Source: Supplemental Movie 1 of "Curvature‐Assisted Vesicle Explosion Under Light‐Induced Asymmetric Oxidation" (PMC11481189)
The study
The authors make giant unilamellar vesicles, cell-free membrane spheres of the unsaturated lipid DOPC, with a water-soluble photosensitizer (HPTS) enclosed inside. Light makes HPTS oxidize the membrane lipids. They film single vesicles under continuous irradiation and test how oxidation affects the membrane's mechanical stability.

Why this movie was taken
It is part of the basic description of the early response to irradiation. One vesicle loaded with 10 mM HPTS in sucrose solution sits in glucose solution. HPTS is excited at 405 nm; the membrane carries a rhodamine-labelled lipid (Rh-DPPE), excited at 561 nm. Red is presumably this lipid label; the paper warns, for similar images, that the signal may be mixed with HPTS. Single panel, line-scanning confocal, 20x objective; images were collected at 50 frames per s. The printed clock runs from 0.00 to 4.00 s; whether 0 s is exactly light onset is not stated. Scale bar 10 µm.

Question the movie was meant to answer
What, if anything, happens to the vesicle's shape and membrane during the first seconds of irradiation, and when?

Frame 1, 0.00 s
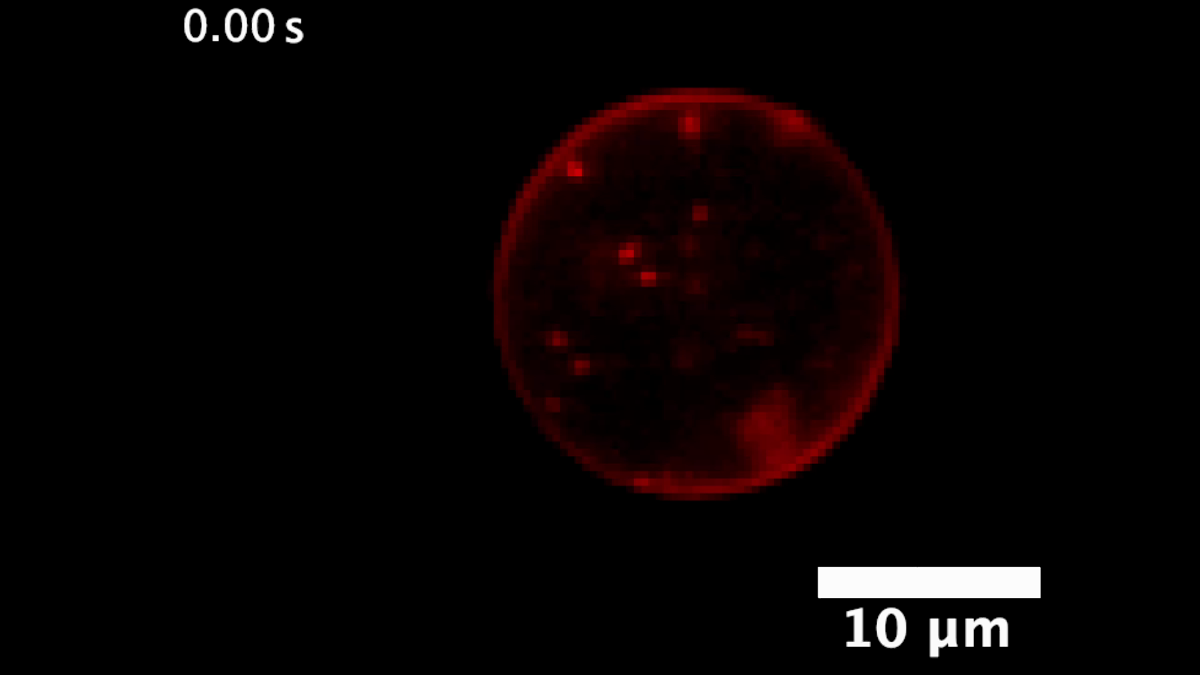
This vesicle is a cell-free model membrane: a DOPC bilayer a few nanometres thick enclosing sucrose and 10 mM HPTS, with glucose outside. The bilayer is fluid and bends easily but stretches only slightly, and over seconds water crosses too slowly to change the volume much. Shape therefore depends mainly on how much membrane area is available for the enclosed volume. Excited HPTS probably generates reactive oxygen species, which attack the double bond in each oleoyl chain. In other oxidized membranes, hydroperoxides enlarge the area per lipid, giving slack and undulations, whereas chain cleavage thins the bilayer and promotes pores. The experiment asks whether and when such changes reach the scale of the whole vesicle.

At clock zero, the vesicle is intact and nearly spherical, about 18 µm across, with the lipid label forming a continuous, smooth rim. It therefore has little visible excess area, although tension cannot be read from roundness alone, and fast or submicron fluctuations could be missed. Small bright spots and a larger diffuse patch near the rim are probably trapped vesicles, lipid aggregates or membrane folds, possibly holding some reserve area. Because the light-onset time is unstated, this may not be a fully unoxidized state.

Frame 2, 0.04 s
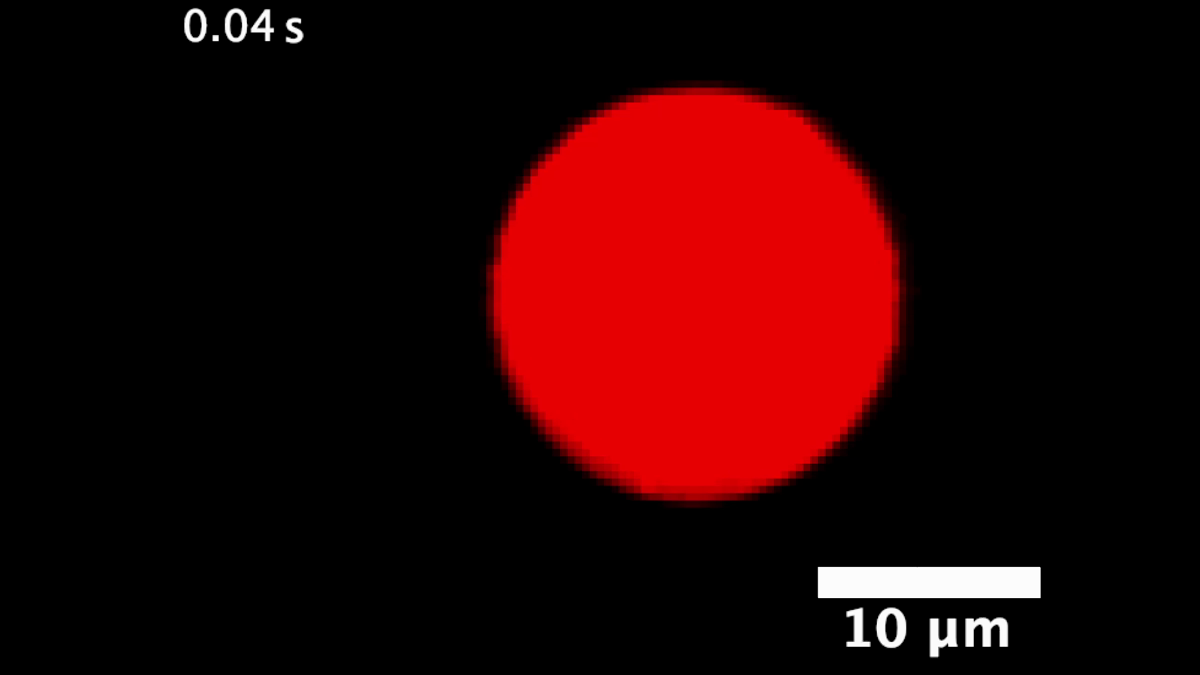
The enclosed HPTS has probably just begun absorbing 405 nm light, so photo-oxidation can now start from inside the vesicle. Within 0.04 s the whole lumen goes from nearly dark to uniformly saturated, as expected if HPTS emission leaks into the lipid-label channel. Redistribution of Rh-DPPE is an unlikely cause: this lipid is poorly soluble in water, and lipids in fluid bilayers typically diffuse only about a micrometre in that time.

The membrane still holds its contents and its shape. The signal ends at the former rim, the outside stays dark, and the vesicle remains round and about 18 µm across. Reactive oxygen may already be attacking lipids, but any area gain is too small to show. Saturation now hides the rim and internal spots, so fine membrane changes cannot be judged.

This revises the earlier caution about clock zero: that frame most likely precedes the 405 nm irradiation, with onset between these frames.

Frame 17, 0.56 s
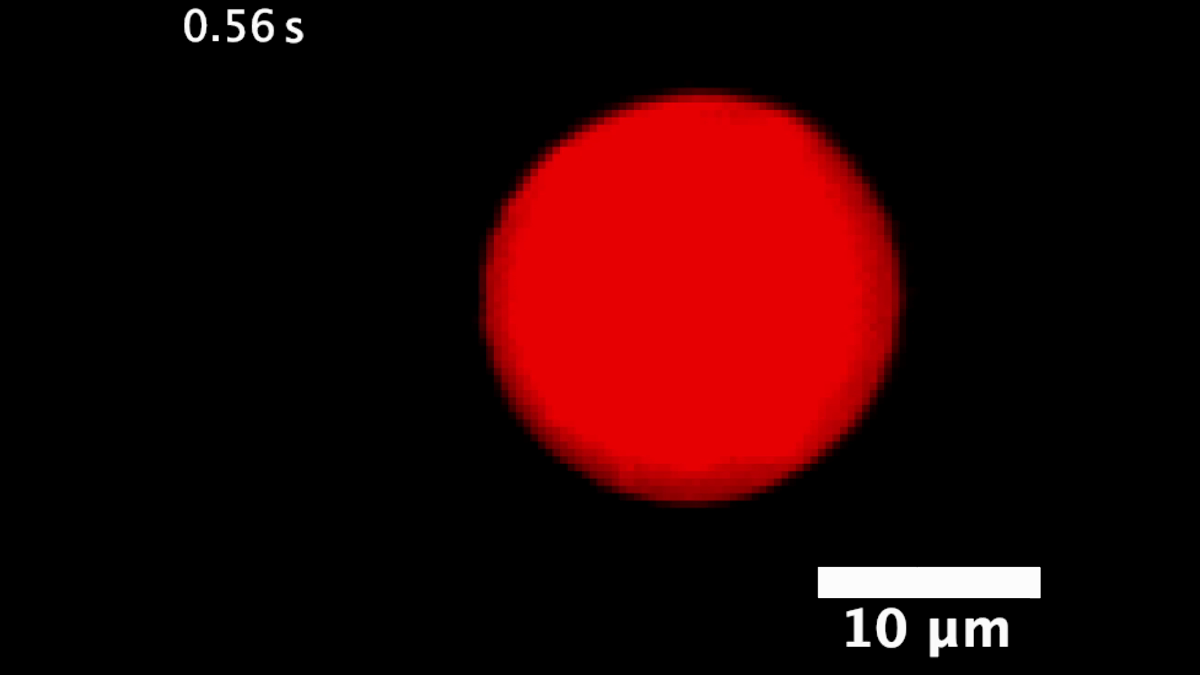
The vesicle keeps its contents enclosed through the first half second of irradiation and is probably just starting to leave its spherical shape. It is round to within about 1% until roughly 0.3 s, then becomes a very shallow oval, about 3% longer than wide by 0.56 s, with the flank toward the scale bar and the flank opposite it flattening together. Hydroperoxides accumulating in the DOPC could be supplying the first extra membrane area. The departure is still smaller than an image pixel on each flank, so on its own it would be weak evidence.

Its HPTS is probably beginning to photobleach: a dimmer margin appears and widens, mainly along one flank and the underside, while the centre stays saturated. HPTS should diffuse across the lumen in roughly a tenth of a second, so local depletion beside the membrane is unlikely. More probably, dye fades throughout and the margin drops below saturation first because the curved edge holds less dye within the optical section; uneven illumination could explain the lopsidedness. Slow leakage is less likely but not excluded, since escaped dye would be diluted in the dark exterior.

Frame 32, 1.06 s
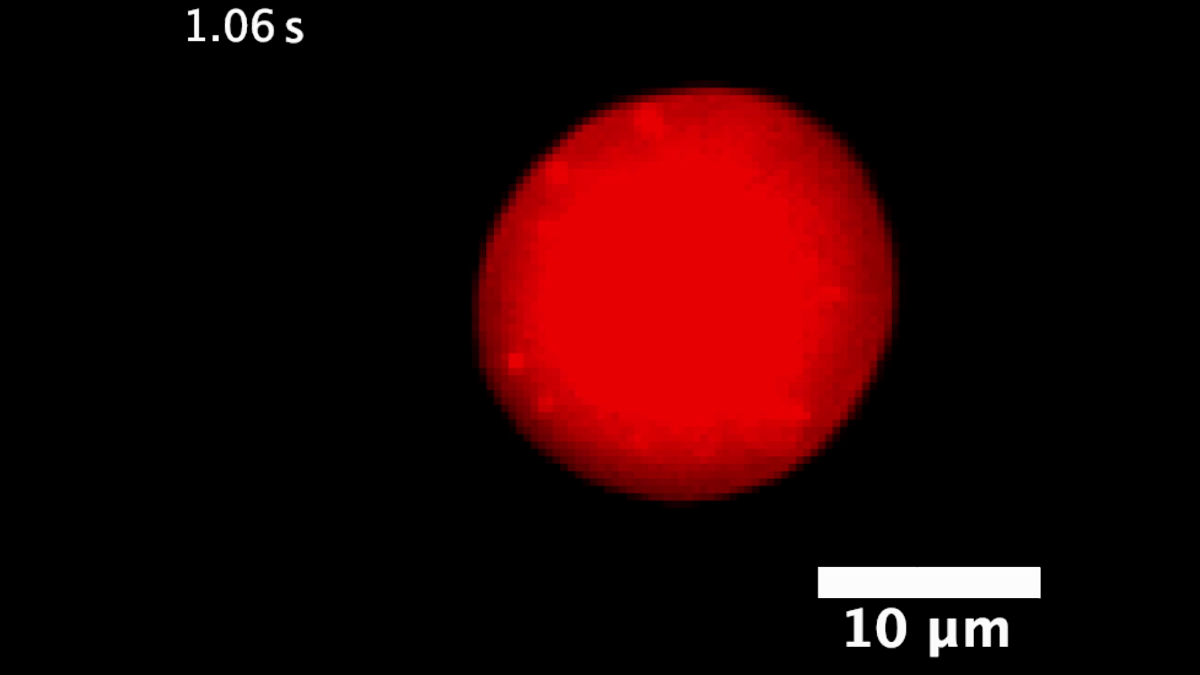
The vesicle is steadily becoming oval, probably because hydroperoxides enlarge the area per lipid while the enclosed volume stays nearly fixed. Its elongation grows from about 3% at 0.56 s to nearly 7% at 1.06 s. The flank toward the scale bar and the flank opposite it are flattened at the same time, and the vesicle lengthens at right angles to them, with only a modest tilt of the long axis. This is one coherent deformation of the whole vesicle, with little sign of finer ripples. That is expected when a bilayer gains a little slack: bending across the whole vesicle costs least energy and, at this size and low tension, should take about a second or more to relax. Very little extra area is needed, under about 0.1% if the vesicle is a simple elongated spheroid. Rotation of an already oval vesicle is less likely, since it began round in section, but cannot be excluded from one optical plane.

HPTS keeps fading, with the unsaturated margin now all around, which fits bleaching throughout the lumen. The edge stays sharp and the exterior dark, so no rupture or large pore is evident. Spots re-emerging near the rim are probably the original trapped vesicles or lipid aggregates, unmasked rather than newly formed.

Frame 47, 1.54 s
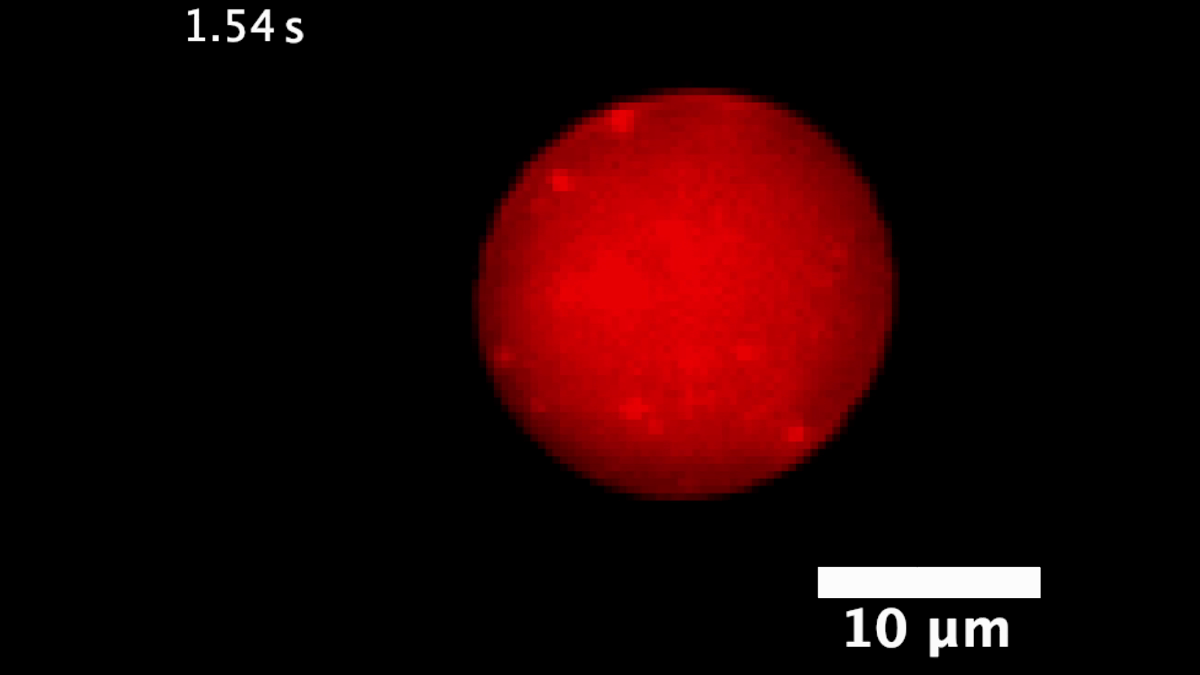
The vesicle reaches its greatest elongation and then begins to return toward a sphere, so its visible slack is probably being taken up. At about 1.26 s it measures roughly 19.4 by 17.9 µm, about 8% longer than wide; by 1.54 s the elongation has halved to about 4%. The long axis hardly turns, and the flank toward the scale bar and its opposite stay flattened together, so this is one oval swelling and subsiding, not flat patches wandering around the membrane. At its peak it needs only about 0.1% more area than a sphere of the same volume, if it is an elongated spheroid. A rise and fall in slack would explain it, but so would a single slow thermal swing of a membrane that stays slightly slack.

The vesicle's mean diameter barely changes, its edge stays sharp and the exterior stays dark, so rupture or substantial volume loss is unlikely. The lumen has almost left saturation, most simply through continued HPTS bleaching, although slow leakage remains possible. Discrete spots, some shifting by about a micrometre near the rim, are probably mobile lipid structures; those newly visible deeper in the lumen may be unmasked or have moved into focus.

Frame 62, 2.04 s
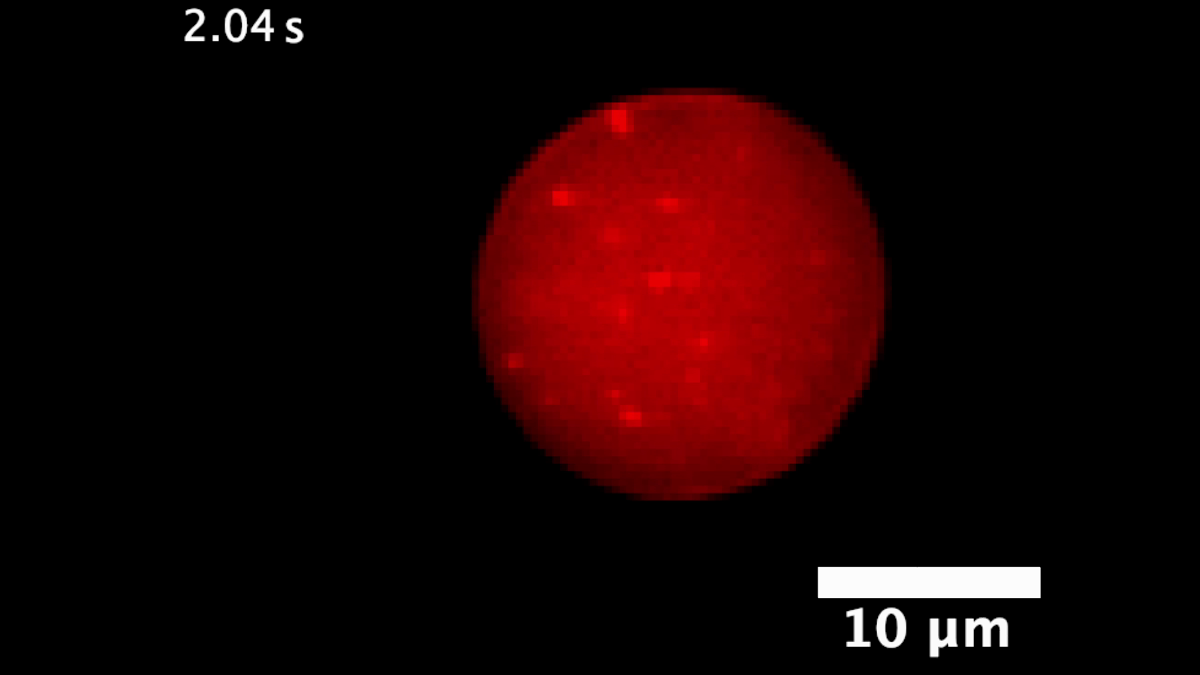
The vesicle finishes rounding up: its elongation falls from about 4% at 1.54 s to 2% at about 1.8 s, and it is round to within 1 to 2% at 1.94 to 2.04 s. It narrows by about 2% across with almost no change in height because the oval is relaxing, while its mean diameter falls by only about 0.5%, so there is no clear loss of volume. The visible slack has therefore gone, and very little had to be removed. It could be stored in small buds or folds, or be filled by a volume gain of only about 0.15%, too small to see, if slightly more water entered. Chain cleavage is a less obvious cause, since truncated aldehyde lipids, like hydroperoxides, occupy more area than intact lipids in simulated bilayers (PMC8102416), though loss of cleaved fragments could still shrink the membrane. A slow thermal swing returning to its mean remains possible.

More lipid-rich spots can now be followed inside the outline, most shifting by under a micrometre. They emerge gradually as the HPTS background fades, so unmasking remains the simplest explanation, though some could be newly formed buds. Parts of the rim also show faintly again. The sharp edge and dark exterior still argue against rupture, with bleaching probably driving most of the dimming.

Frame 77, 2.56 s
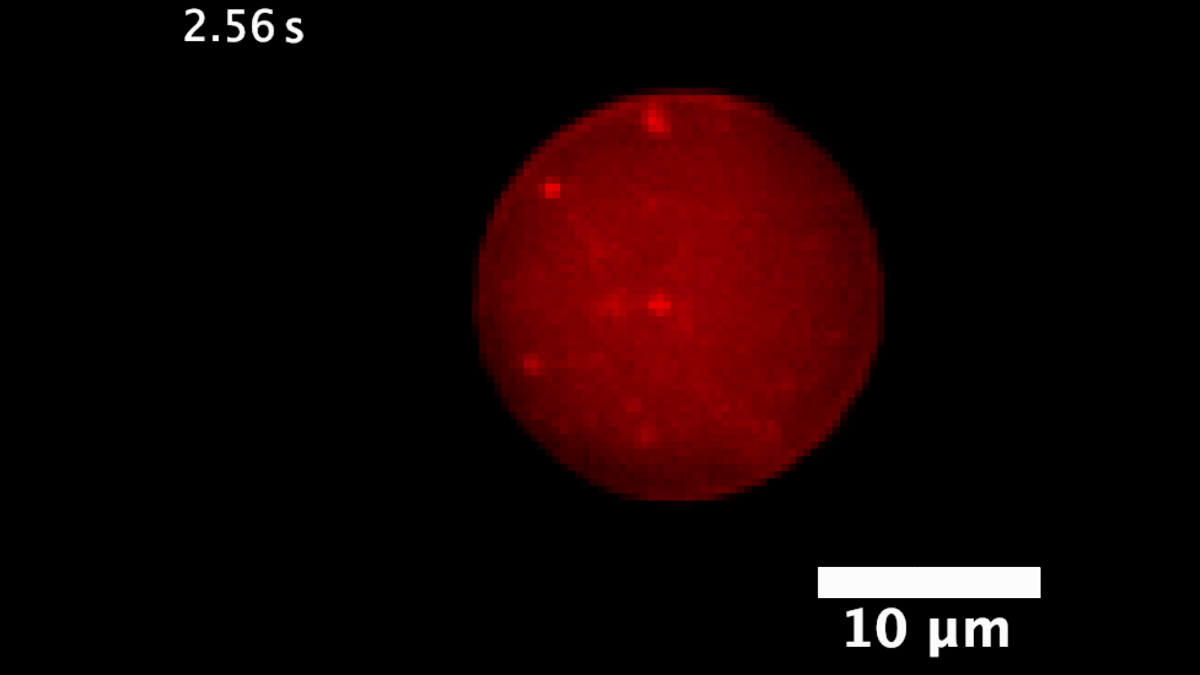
The membrane has settled back to a near-sphere and stays there: through 2.56 s the vesicle is round to within about 1%, and no flank departs from a circle by more than about 0.1 µm, well below an image pixel. Any remaining undulations are several times smaller than the earlier oval. That fits a bilayer with little visible slack, although tension itself is not measured and a still membrane need not be tense. Mean diameter is unchanged, so no net volume loss is evident.

The spots behave like small lipid structures moving by Brownian motion. The one nearest the top slides about 1.5 µm along the rim, and the central one shifts about 1 µm, as expected for submicron particles in half a second. Several others fade, probably by leaving focus. Fewer bright spots remain, which gives no support to progressive budding.

HPTS keeps dimming throughout the lumen while the exterior stays dark, and the labelled rim stands out more clearly. Bleaching still fits best, though slow leakage remains possible.

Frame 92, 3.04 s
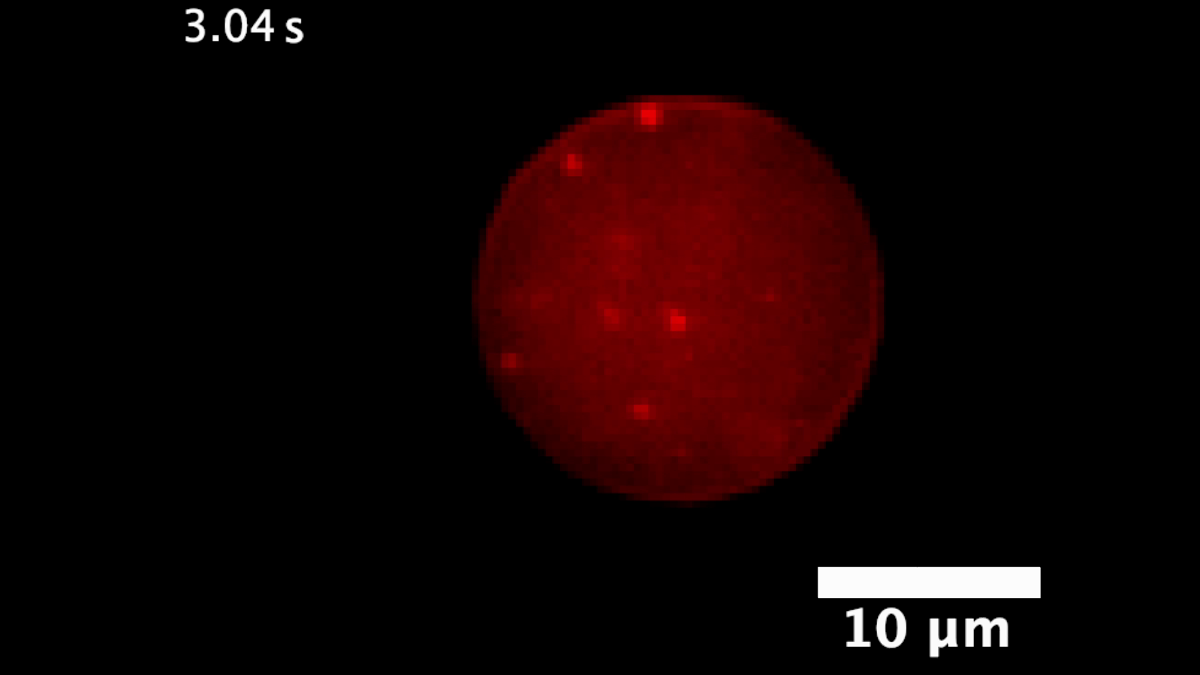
The membrane still encloses its lumen and stays nearly spherical after about three seconds of irradiation, with no visible build-up of slack. The upper shoulder opposite the scale bar looks faintly flat at about 2.94 s, and the flank near the upper rim spot does at 3.04 s. Both are about a pixel deep, so they hint at weak undulations at most. Width is unchanged and height differs by only about one pixel, so any oxidation-driven area gain is too small to see or is held in submicron structures.

HPTS keeps fading across the lumen while the exterior stays dark. If bleaching is the main cause, as seems likely, fewer HPTS molecules remain to drive oxidation, so its rate may also be falling.

The lipid-rich spots mostly wander by about 1 to 1.5 µm. The top one stays beside the rim and may be attached, while the central ones could be free in the lumen or on membrane above or below focus. None visibly forms from the rim.

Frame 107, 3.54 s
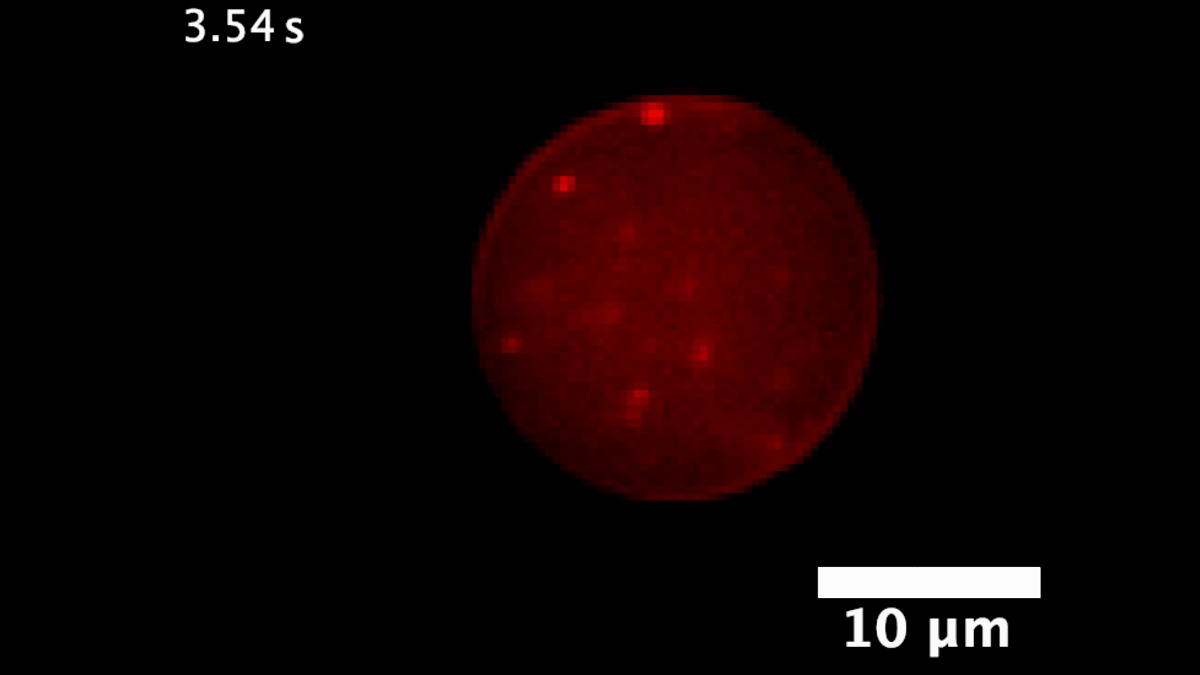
The vesicle is still closed and nearly spherical about three and a half seconds into irradiation, so oxidation has not yet produced any lasting, visible change in membrane area or enclosed volume. Its width and height match those at 3.04 s within about a pixel, and no flattened stretch stands out clearly from pixel noise. Any lipid damage must be small, offset by competing effects, or held below this resolution.

HPTS continues to dim throughout the lumen, exposing the continuous Rh-DPPE rim, as expected from bleaching, though slow leakage still cannot be excluded.

The lipid-rich spots keep diffusing: the central one wanders nearly 2 µm, and the upper-flank one drifts about 0.5 µm farther inward from the rim. The lower one intermittently resolves into two, separating by over 1 µm, closing up and separating again in a new orientation. These are probably two nearby particles or a flexible linked pair, rather than one structure dividing.

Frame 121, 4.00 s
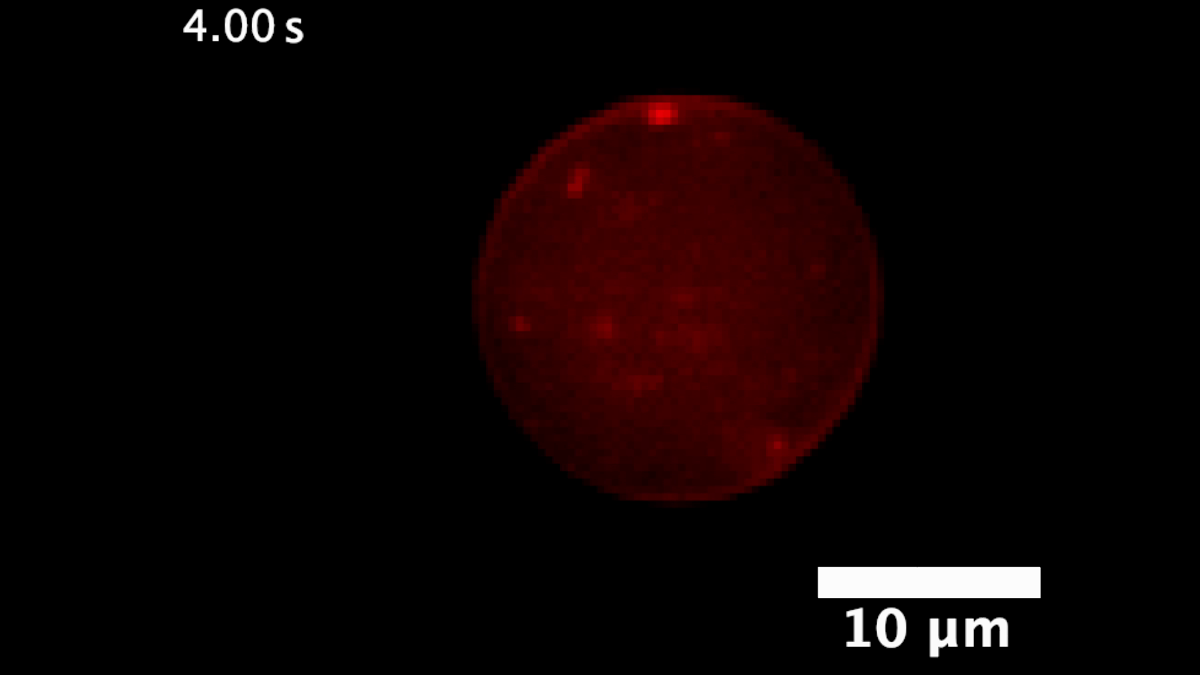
The vesicle ends the movie closed and nearly spherical, with the same diameter as at 3.54 s and an outline round to within 1 to 2%, so neither slack nor volume loss has reappeared.

HPTS keeps fading inside a continuous Rh-DPPE rim, with no sign of rupture. The fade has followed a nearly constant fractional rate, a little under half per second, at the centre and near the edge alike since each left saturation. That fits first-order bleaching of a well-mixed lumen, though steady leakage could look similar. The upper-flank spot is elongated again by 3.76 s and then changes orientation, probably an irregular particle or linked pair tumbling. The central and lower spots blur and fade, as if leaving focus.

Over the whole record, the vesicle makes one smooth excursion: it leaves the sphere from about 0.3 to 0.5 s, is most oval at about 1.26 s, and is round again by about 1.9 s, then stays so for two seconds. A brief gain in area from hydroperoxides, then hidden in submicron structures or taken up by a very small volume gain, would fit. Neither tension nor lipid chemistry is measured here, so this remains a guess.

